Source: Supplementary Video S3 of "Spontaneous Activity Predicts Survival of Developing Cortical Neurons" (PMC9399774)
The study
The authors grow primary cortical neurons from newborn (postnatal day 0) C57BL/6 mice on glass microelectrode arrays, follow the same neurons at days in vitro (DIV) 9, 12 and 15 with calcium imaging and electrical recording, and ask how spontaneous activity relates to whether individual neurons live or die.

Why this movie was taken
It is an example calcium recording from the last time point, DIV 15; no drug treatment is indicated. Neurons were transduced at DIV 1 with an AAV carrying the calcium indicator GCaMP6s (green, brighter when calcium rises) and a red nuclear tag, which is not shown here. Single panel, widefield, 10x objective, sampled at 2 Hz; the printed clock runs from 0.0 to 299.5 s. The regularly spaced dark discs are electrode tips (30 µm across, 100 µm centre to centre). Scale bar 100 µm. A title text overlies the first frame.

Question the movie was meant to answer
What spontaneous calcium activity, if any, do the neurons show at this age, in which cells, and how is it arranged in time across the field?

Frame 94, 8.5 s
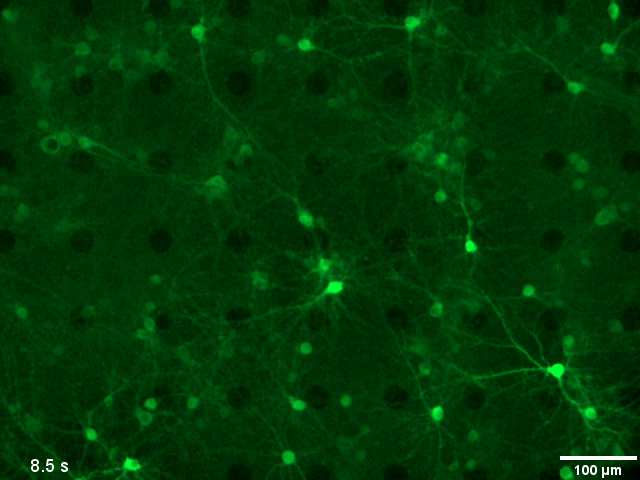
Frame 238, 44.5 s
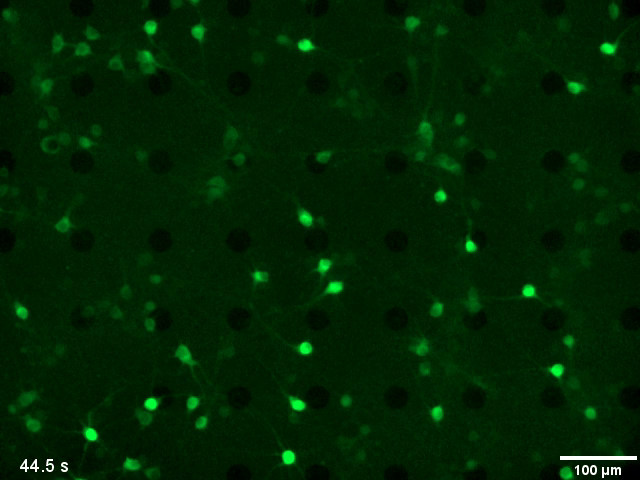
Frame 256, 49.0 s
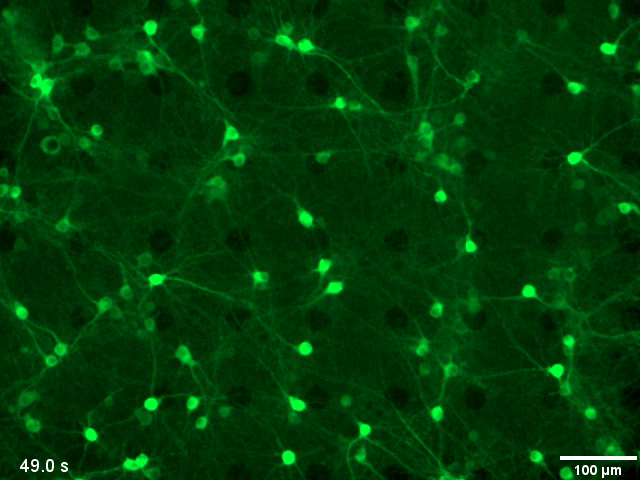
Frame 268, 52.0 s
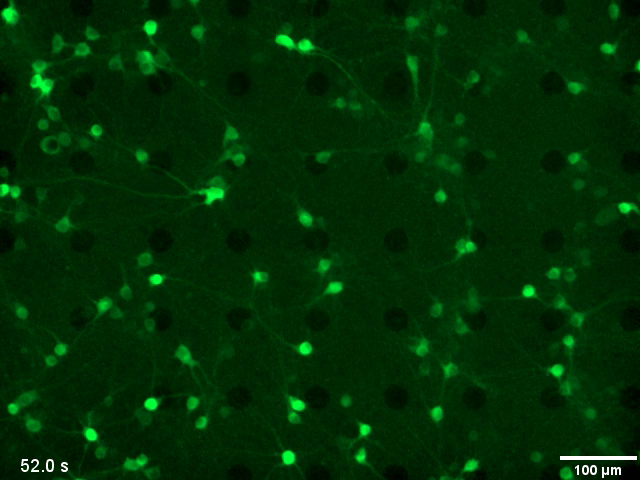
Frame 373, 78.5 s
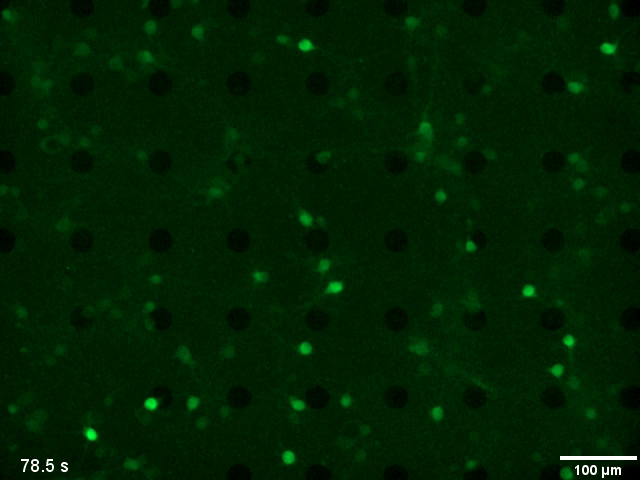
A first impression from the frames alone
Two intermingled assemblies fire in different temporal modes within one culture. Seen: the central group fires trains with bursts about every 3 s for a minute or more (8.5-92 s and from about 230 s). The second group fires single bursts or short series (105.5-117.5, 151.5, 171-173 s) with silences between. Both sets spread widely and interdigitate, so this is not a left/right split. Established: many cultures of this age burst globally, and trains of bursts are known. Inference: different recurrent wiring, cell types or adaptation kinetics may give each assembly its own rhythm. Two persistent modes in one dish would mean that a whole-dish burst rate averages two different activity histories, which matters for a survival study.

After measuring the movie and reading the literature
Two intermingled neuron groups keep different burst rhythms
In one dish of mouse cortical neurons, two spatially mixed groups of cells burst largely but not wholly separately, one in minute-long trains with a burst about every 3 to 4 seconds and the other in occasional single bursts or short series, and 88 of 116 cells fell in the corresponding group three days earlier.

What cannot be tested here comes first: there is one dish, no marker, no electrode trace and no perturbation, so cause and generality are open.

Within that limit, a whole-field burst rate hides two populations. The movie is stable to 0.1 pixel. Among 116 compact somata, two activity patterns stand far above shuffled data and a two-way split scores best at DIV 15. The index is bimodal: 46 cells are clearly A, 40 clearly B and 30 lie between. In the large events at 106 and 171 s, 37 of 40 B cells respond but only 2 and 0 of 46 A cells. In the opening train 45 of 46 A cells respond and 9 of 40 B cells. This is not only a product of sorting: groups made from the first half predict the second, with 44 of 53 B against 3 of 63 A cells joining the 171 s event.

The rhythms differ. A bursts about every 3 s in two long episodes separated by more than two minutes. B fires single bursts or short series, median interval 7.5 s, with gaps up to nearly a minute. One correction to the first reader: B also fires inside A trains, and 8 of 15 B peaks coincide with A peaks, more than the 4.2 expected. The groups are weakly coupled, not independent. They interdigitate, with only a mild spatial bias.

The other two movies show the same field earlier. At DIV 12, clustered separately, the same kind of split appears: 49 of 55 A against 1 of 38 B cells join the main train, and 32 of 38 B against 2 of 55 A join an isolated burst. Across the two days 88 of 116 cells fall in the corresponding group. Membership is partial: 28 cells change, and only 25 of 40 clear B cells were clearly B before. Three or four groups fit DIV 12 slightly better. DIV 9 shows a weak tendency only.

The best reading is two overlapping, weakly coupled networks with bridging cells. One group being simply inhibitory is unlikely, given group sizes and under-labelled Gad67 cells; excitatory subtypes remain possible.

The source paper already shows interspersed modules at DIV 9. I found neither module rhythms nor membership over days in what I read or in its seven figures. Superbursts of whole cultures, sub-populations within shared bursts and partly separate bursting in imposed compartments are known. What is left as new is their combination in one unpatterned field, seen on two days in one dish.

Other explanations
1. Cell type, about 15-20%. For: A resting signal slightly higher (22.5 v 16.1, p=0.03), which may reflect local background. Against one group being simply inhibitory: 46 A and 40 B among 116, while the virus marks 41% of Gad67 cells v 82% of neurons (Fig S1). Excitatory subtypes remain open; no marker in the movie.
2. One network with graded participation and state changes, about 12%. For: 30 of 116 intermediate, 19 of 116 respond in both, B peaks coincide with A above chance at DIV 15. Against: 0 of 46 strict A join the 171 s event; double responders fewer than chance on both days (19 v 32; 4 v 22).
3. Artefact (drift, neuropil, saturation, brightness wander), under 3%. Drift is negligible, B responses exceed 100 grey levels in somata, and the split recurs at DIV 12.
4. A spatial border, under 5%. Labels are nearly mixed, with a mild bias.
5. B recruited from outside the field. Cannot be excluded; the array extends beyond the view.

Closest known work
Nearest: PMC9399774 (source, opened). Same: interspersed functional modules in these cultures at DIV 9. Left as new: a temporal mode per group, near-exclusive firing in large events, and follow-up of membership from DIV 12 to 15.
PMC1420316 Wagenaar 2006 (opened, passages): superburst trains with burst-free minutes at 7-11 div in cortical cultures. Differs: patterns classed per culture, not two interleaved cell groups at once.
PMC4815764 Yada 2016 (opened, passages): burst types built from electrode sub-populations. Differs: sub-populations follow each other within shared network bursts, about 3 weeks in vitro.
PMC4175468 Bisio 2014 (opened, passages): two sub-populations with partly separate bursting over weeks. Differs: physically separated by PDMS compartments.
PMC6783273 Okujeni 2019 (opened, passages): self-organised modularity from spatial clustering, superbursts. Differs: modules are spatial.
PMC9168126 neocortical-hippocampal coculture (abstract opening only): different rhythms, but in two networks.

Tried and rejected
First clustering on raw traces mixed in electrode-edge and dendrite spots; replaced by compact somata visible on both days. A strict derivative event detector missed most A bursts because dense trains inflate its noise estimate, and the script stopped with an error; replaced by peak prominence, with and without a participation filter; small DIV 12 bursts may still be missed. With DIV 15 labels applied at DIV 12 the split is weaker: 25-31 s event 32 of 40 B but 12 of 46 A, train 39-80 s 35 of 46 A but 9 of 40 B, 254-260 s event 32 of 40 B but 13 of 46 A.
DIV 9: A rises more than B in two slow episodes (11.7 v 4.1, p=0.016; 8.4 v 4.0, p=0.018); B rises slightly more in one short event (p=0.02) and not significantly in the other (p=0.11); index rho 0.26, p=0.005, but silhouette at k=2 only 0.09. No two-mode claim for DIV 9. A clean spatial split was tested and rejected. Figure 6A modules were not matched to this field.

